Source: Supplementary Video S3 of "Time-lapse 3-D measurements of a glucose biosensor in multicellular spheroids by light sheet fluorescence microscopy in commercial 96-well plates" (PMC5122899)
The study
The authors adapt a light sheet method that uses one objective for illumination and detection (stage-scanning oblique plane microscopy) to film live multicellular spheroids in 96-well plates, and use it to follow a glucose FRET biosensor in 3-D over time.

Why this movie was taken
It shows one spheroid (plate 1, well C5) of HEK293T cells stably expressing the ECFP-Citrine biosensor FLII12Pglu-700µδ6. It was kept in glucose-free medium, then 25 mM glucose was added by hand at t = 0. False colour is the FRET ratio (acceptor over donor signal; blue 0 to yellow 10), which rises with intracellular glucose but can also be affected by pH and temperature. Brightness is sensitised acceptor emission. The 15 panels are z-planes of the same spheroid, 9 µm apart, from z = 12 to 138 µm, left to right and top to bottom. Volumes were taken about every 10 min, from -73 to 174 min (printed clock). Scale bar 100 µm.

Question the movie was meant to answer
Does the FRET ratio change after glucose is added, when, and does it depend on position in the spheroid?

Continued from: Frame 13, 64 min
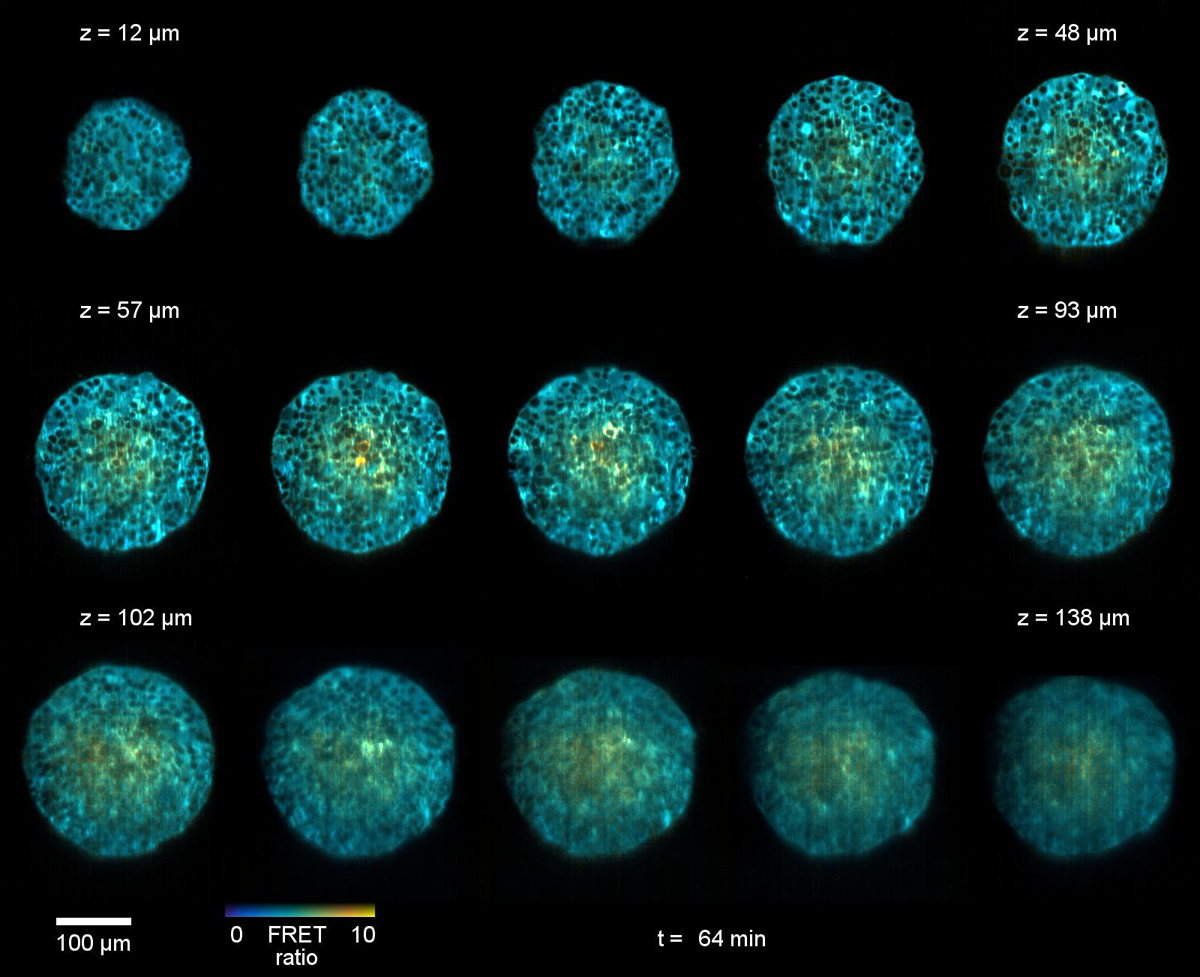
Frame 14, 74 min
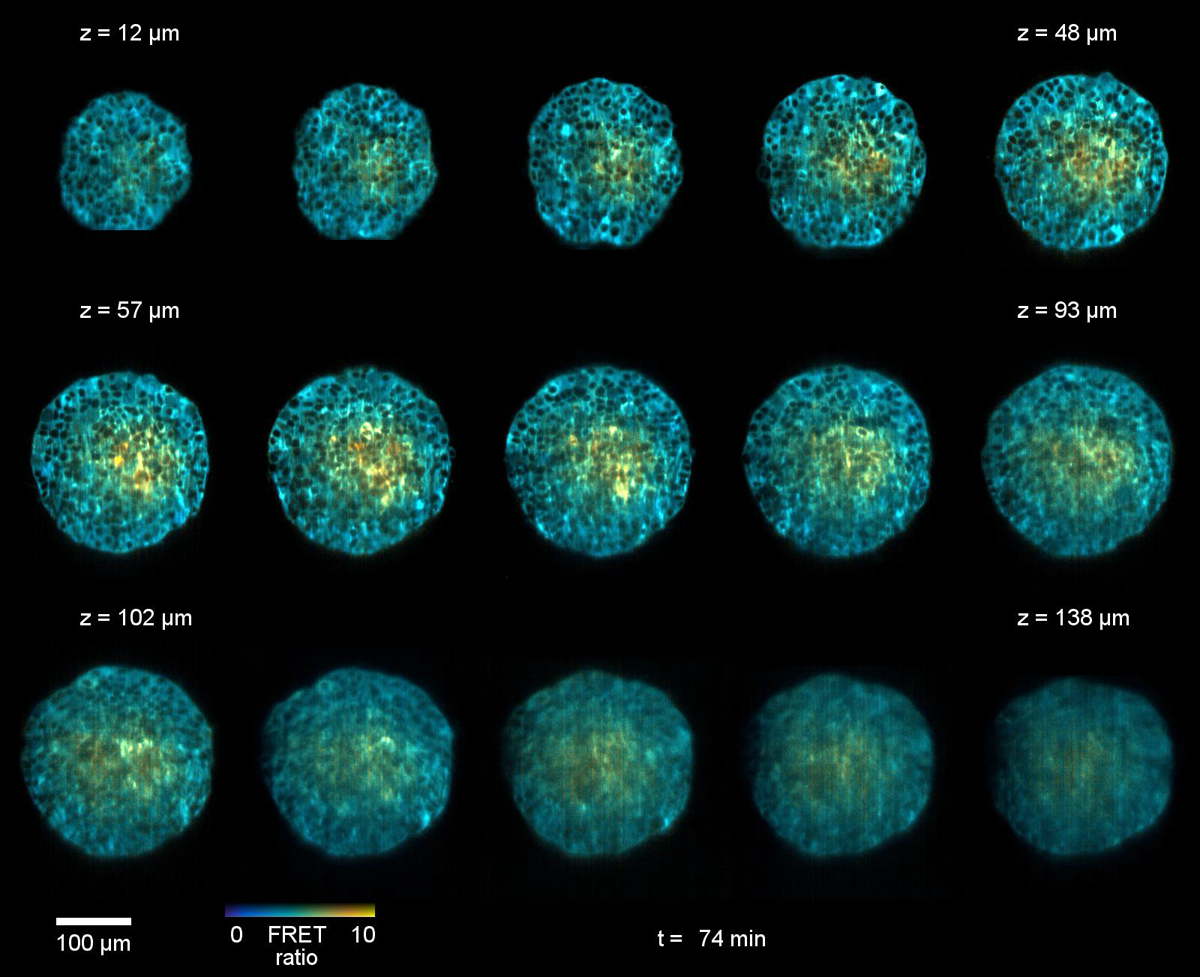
The interior now reads higher again, but only on one side of the core, so it is doubtful that the inner cells as a whole have filled further. Strongly expressing cells and the high-ratio cluster show that the ball has moved about one plane shallower. Matching the same tissue (z = 66 µm then, 57 µm now), one half of the core has gained roughly half a unit within ten minutes while the other half reads as it did at 64 min, and the rim hardly changes. If this is glucose, entry exceeds phosphorylation in those cells alone, perhaps because hexokinase slows there as glucose-6-phosphate builds up.

The one-sided rise occupies the same lateral position in every plane from z = 12 to about 75 µm and fades deeper. At z = 12 to 21 µm it lies probably only a few cell layers beneath the cap, so depth from the surface cannot explain it. A metabolic change would have to start together in a whole column of cells, whereas a disturbance in a shared light path would produce this naturally. An optical cause is therefore at least as likely, and the rise needs to persist to count as filling. Cells around the cluster now also read high, yet nuclei still exclude sensor, arguing against widespread rupture.

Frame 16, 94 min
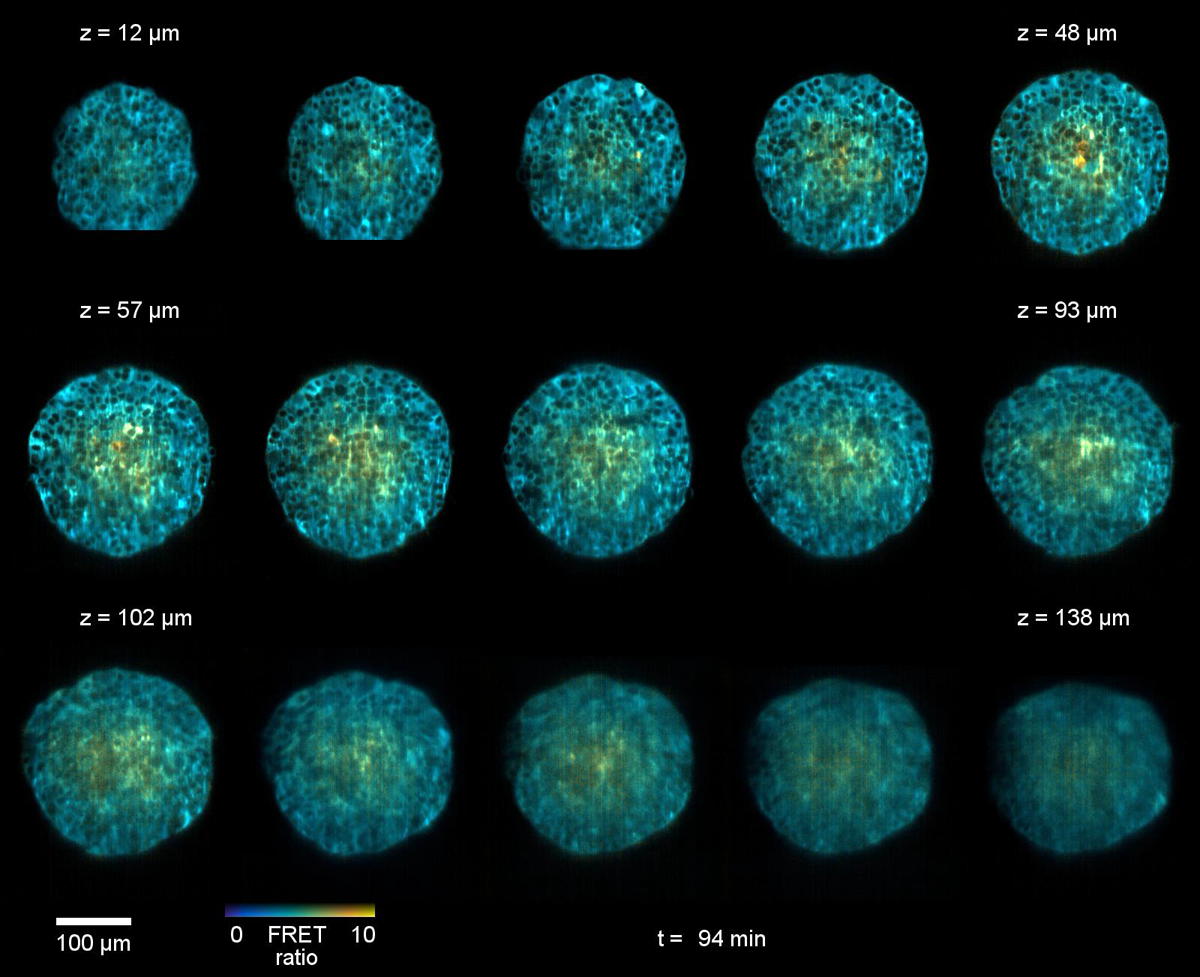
The inner cells are back near the level they held at 64 min, still above the rim. At 84 min the core's FRET ratio is still raised by about 0.3 but evenly on both sides; by 94 min it falls by about another 0.3 and narrows. Strongly expressing cells show the ball moving roughly half a plane deeper and then about two shallower, so tissue at z = 66 µm at 74–84 min now lies near z = 48–57 µm, where the core reads lower. With 25 mM outside, supply should not run out this soon. The other newly fed spheroids on the plate (Video S4) show no such drop at the centre, so a shared recovery of glycolysis is a weak explanation; a local change or an optical fluctuation fits as well.

The lopsided extension toward the cap had already gone at 84 min and did not return, even though shallow planes now cut deeper tissue. Its disappearance within one volume makes a shared light path its likelier cause, so that part of the 74 min rise should not be read as renewed filling.

The high-ratio cluster persists as a compact group, now at z = 48 to 57 µm. Surrounding cells remain packed, with nuclei excluding sensor, so the decline does not accompany visible breakdown.

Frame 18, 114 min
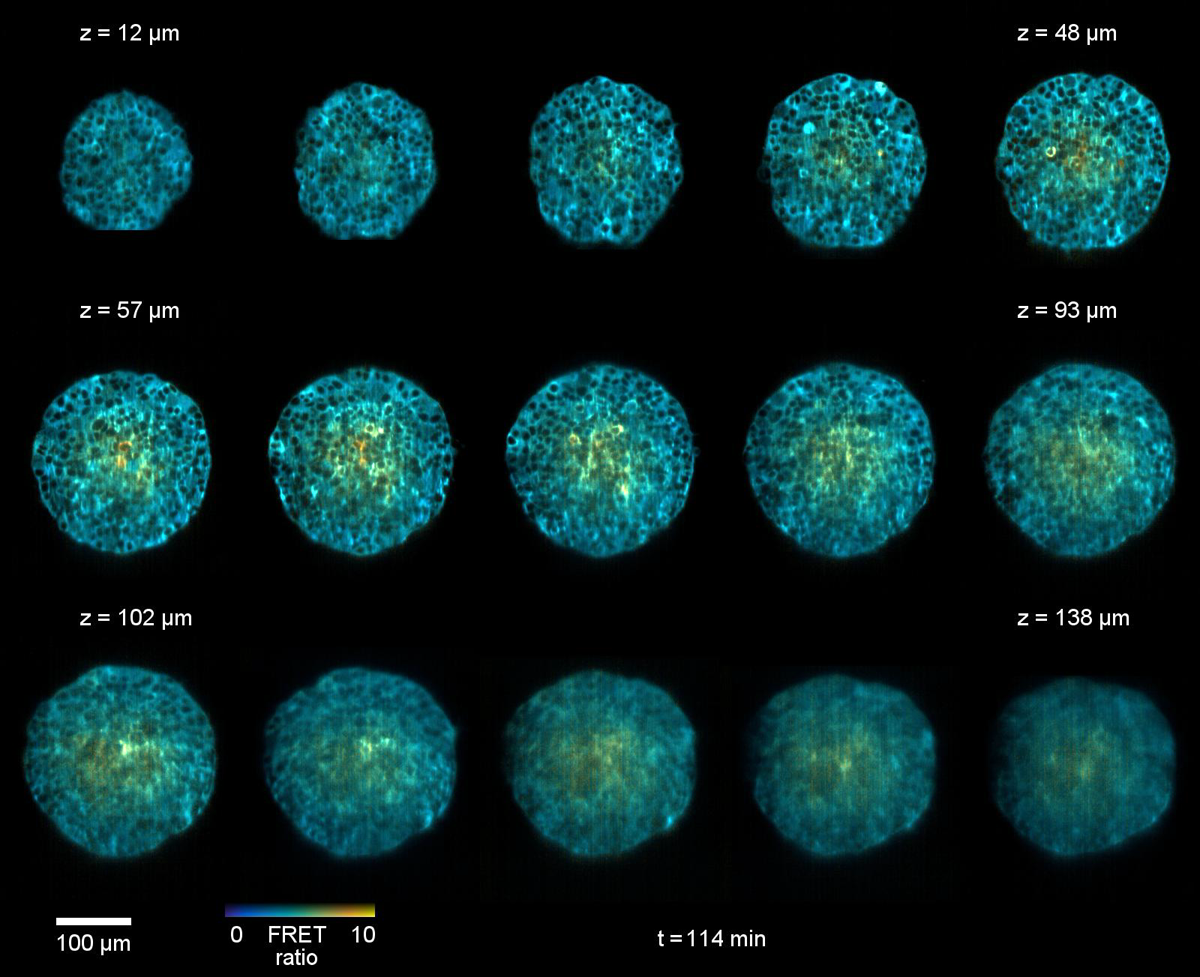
The inner cells now hold a roughly steady glucose level, still above the rim: the decline seen at 94 min has not clearly continued. At 104 min the FRET ratio is nearly unchanged. By 114 min the shallow planes read lower, but the ball has moved one to two planes deeper, so these planes now cut tissue nearer the cap. The high-ratio cluster, for example, has moved from z = 48-57 µm to about z = 57-66 µm, and around it the core ratio is much as before. The rim remains low and flat. Transport and phosphorylation are therefore probably close to balance in both zones, at a higher free-glucose level inside, though scattering could still inflate the difference.

A distinct inner cell with a high ratio, at z = 30 µm at 104 min and z = 48 µm now, shows sensor in a ring around a dark centre, probably its nucleus. That suggests an intact cell, so at least some high readers are not ruptured; they may differ in glucose handling, stress or pH.

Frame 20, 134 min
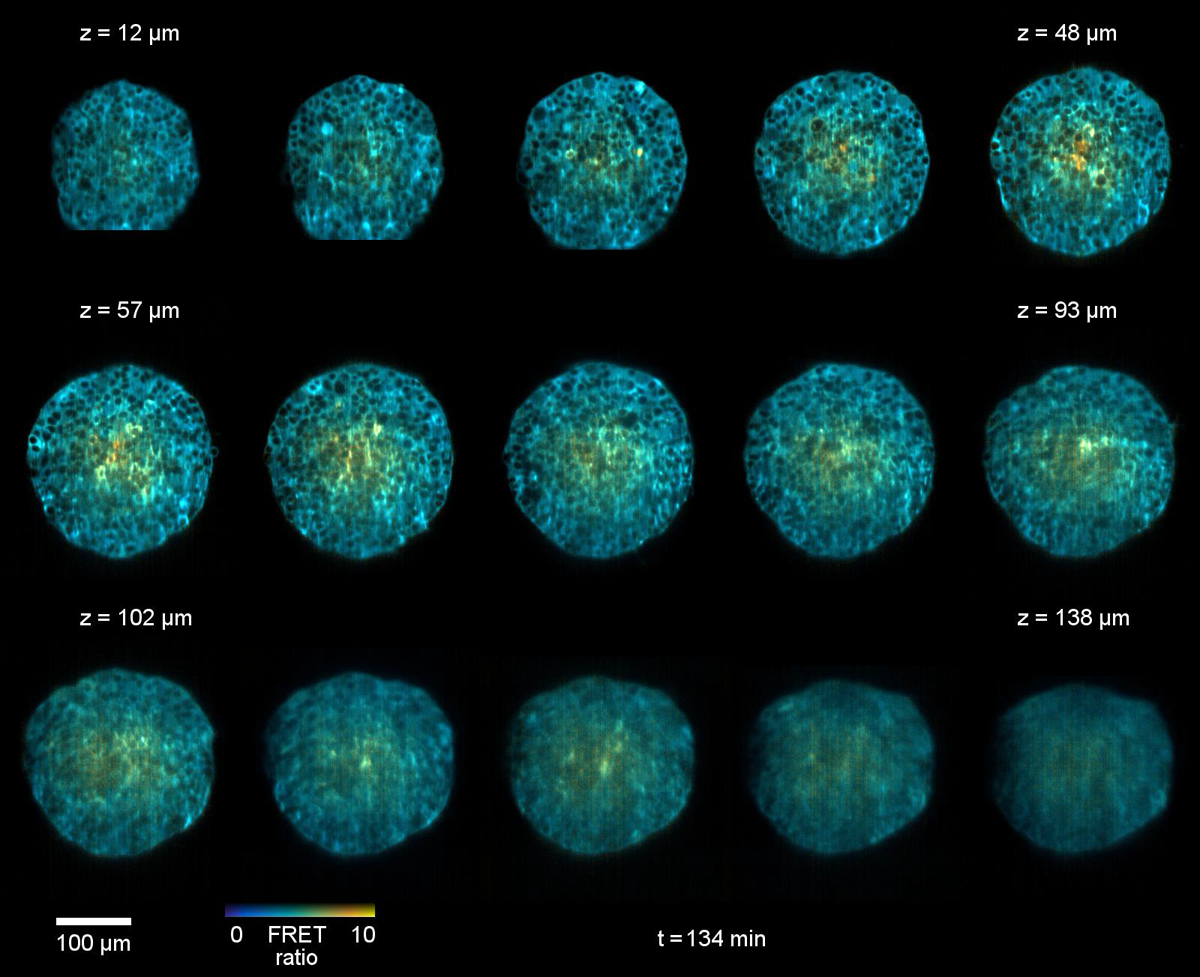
The cells are holding the glucose balance reached by 104 to 114 min: inner cells still read higher than the rim, and neither zone shows a lasting rise or fall. The ball has moved about one plane shallower in each 10 min step, carrying the ring-shaped, high-ratio inner cell from z = 48 to 39 to 30 µm. The higher ratio now seen in shallow planes is therefore mostly deeper tissue coming into view. Once tissue is matched (z = 66 µm then, 48 µm now), the core reads much the same. Entry and phosphorylation probably remain near balance more than two hours after addition, with no sign that the core is running short of glucose.

The ring-shaped cell has kept sensor around its dark centre for about 30 min, so its high ratio is a sustained state of an apparently intact cell. The high-ratio cluster also persists, now around z = 48 to 57 µm, without clear spread. Cells elsewhere stay packed, with nuclei excluding sensor.

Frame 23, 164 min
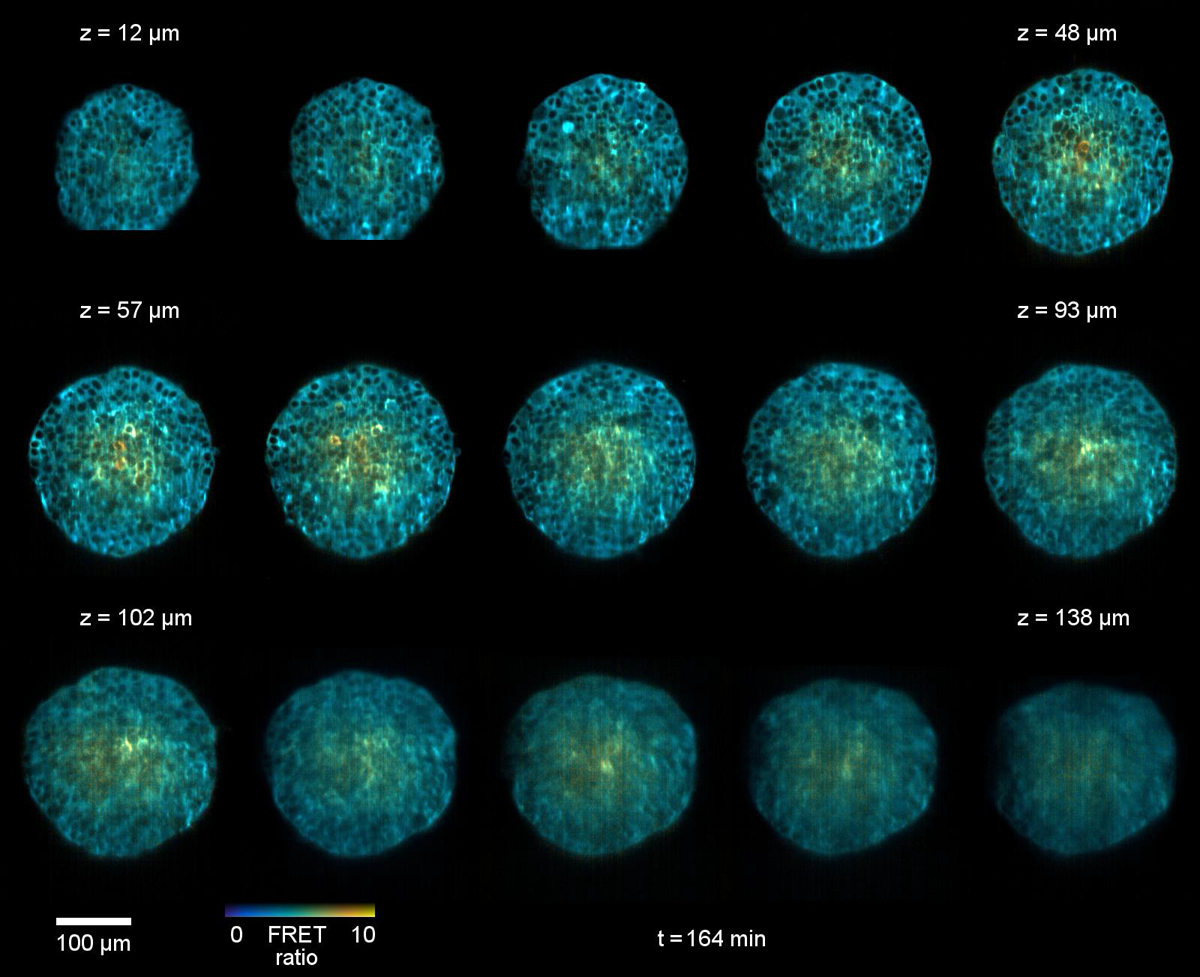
The cells keep the same glucose balance for another 30 minutes: inner cells still read higher than the rim, whose FRET ratio holds near 4.1, a little above its level before addition. The ball holds still until about 144 min and then sinks by only about half a plane, so a strongly expressing cell best seen at z = 21 µm comes into focus at z = 30 µm. Matched core tissue reads about the same, 5.6, throughout. Transport and phosphorylation therefore probably still match, with neither renewed filling nor clear depletion nearly three hours after addition.

The ring-shaped high-ratio cell stays at z = 30 µm until 154 min, then leaves that plane as the ball sinks. It is not clearly recognisable at z = 39 µm, so its fate is open, though it may lie between planes. Several cells in and near the high-ratio cluster, now around z = 48 to 66 µm, show sensor surrounding dark centres, probably nuclei. That weakens the earlier idea of gross damage, but not of stress or altered pH.

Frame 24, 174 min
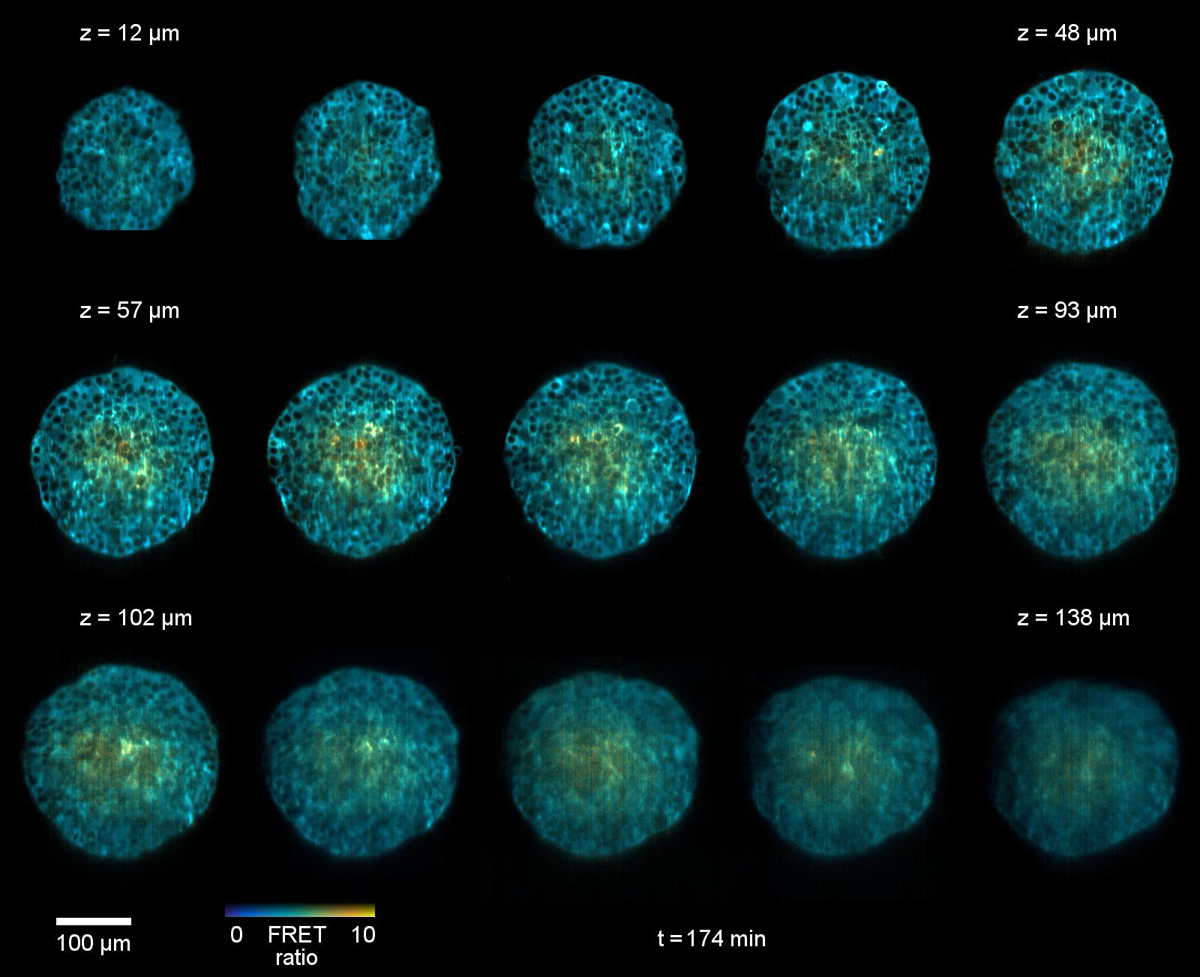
The cells end the recording still holding the glucose balance described since about 104 min, with inner cells reading above a flat rim. The ball sinks most of one more plane: the strongly expressing cell moves from z = 30 to 39 µm, and the high-ratio cluster is now strongest at z = 66 µm. The new high readers at z = 75 µm are therefore carried in from shallower planes rather than newly filled cells, and matched core tissue reads much the same. One of them still shows sensor around a dark centre, suggesting an intact cell.

Over the whole movie, the FRET ratio rises within minutes of addition. The rim peaks at 14 to 24 min and then gives back about two thirds of its gain, mostly by 94 min; the core rises for 30 to 40 min and largely keeps its gain. No inward-moving front or starved core appears, so supply probably does not limit inner cells; slower phosphorylation there could explain their higher level. Spheroids kept without glucose (Video S4) stay low and even, and in spheroids kept in glucose an inhibitor brings the raised centre down to that same level. The gradient therefore depends on glucose, although scattering at depth may still exaggerate its size.

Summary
Each HEK293T cell's cytosolic sensor reports free glucose, the balance between transporter-mediated entry and removal, mainly by hexokinase. From -73 to -23 min, the glucose-deprived cells kept a low FRET ratio (about 3.5 to 4) from rim to core, as expected if little sensor was occupied. At 4 min after addition the ratio was slightly higher, partly perhaps from handling, and by 14 min it had clearly risen. The rim peaked near 4.75 at 14 to 24 min, then declined to about 4.1, giving back two thirds of its gain. The core climbed to about 5.8 by 34 min and largely stayed there, reading 5.5 to 5.7 from 104 to 174 min. A higher core reading at 74 min was one-sided, gone from that side by 84 min, and is at least partly optical. Entry probably outpaced phosphorylation at first, then the two came near balance, at a higher free-glucose level inside. Cells stayed packed, with sensor excluded from nuclei where resolvable. The ball drifted along z, so matched tissue was compared rather than fixed planes.

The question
The movie answers it largely. The ratio rises after addition: faintly at 4 min, clearly by 14 min, and until about 34 min inside the spheroid. Controls on the same plate (Video S4) support glucose as the cause. Spheroids without glucose stay low and even, apart from a 0.1 rise at 4 to 14 min, while spheroids already in 25 mM glucose rise by about 0.4 then, so the 4 min change alone is not specific. The response depends on position: the baseline is nearly even, whereas inner cells exceed the rim from 24 min on. The three other treated spheroids do the same. No inward-moving front appears, but 10 min sampling could miss one; at 4 min the treated spheroids' rims had on average gained slightly more than their centres. An inhibitor removes the raised centre in glucose-fed spheroids, so the gradient depends on glucose. Its true size is unresolved, because scattering or weak donor signal at depth could exaggerate it and nothing reports pH.

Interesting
First, inner cells end with a higher ratio than outer ones, opposite to a supply limit. They may phosphorylate glucose more slowly or transport it faster. Several spheroids kept in glucose show a similar gradient, so it looks like a standing property rather than a response to deprivation. Confidence is high for the pattern, low for the cause. Donor lifetime imaging, a glucose-insensitive sensor, and measuring the ratio's fall after blocking transport, rim against core, would help.

Second, a small central cluster reads high throughout, and it already stood about 0.8 above its neighbours before any glucose was added. Its excess is therefore not simply faster filling. A comparable spot in another spheroid stays high after an inhibitor lowers its neighbours. Stress, altered pH or weak donor signal are possible, though some cells show sensor around dark centres and look intact. Persistence is fairly certain, cause is not. A viability dye, a pH sensor and single-cell tracking would test this.

Third, the rim overshoots. Part of its early fall, between 24 and 44 min, is shared by spheroids that never lacked glucose, so it probably reflects recovery from handling. The slower fall after 44 min is seen only in newly fed spheroids and ends near the level of continuously fed rims, which fits glycolysis recovering after deprivation. Confidence is moderate for the pattern, low for the cause. Lactate measurements and temperature logging during a matched mock addition would test it.

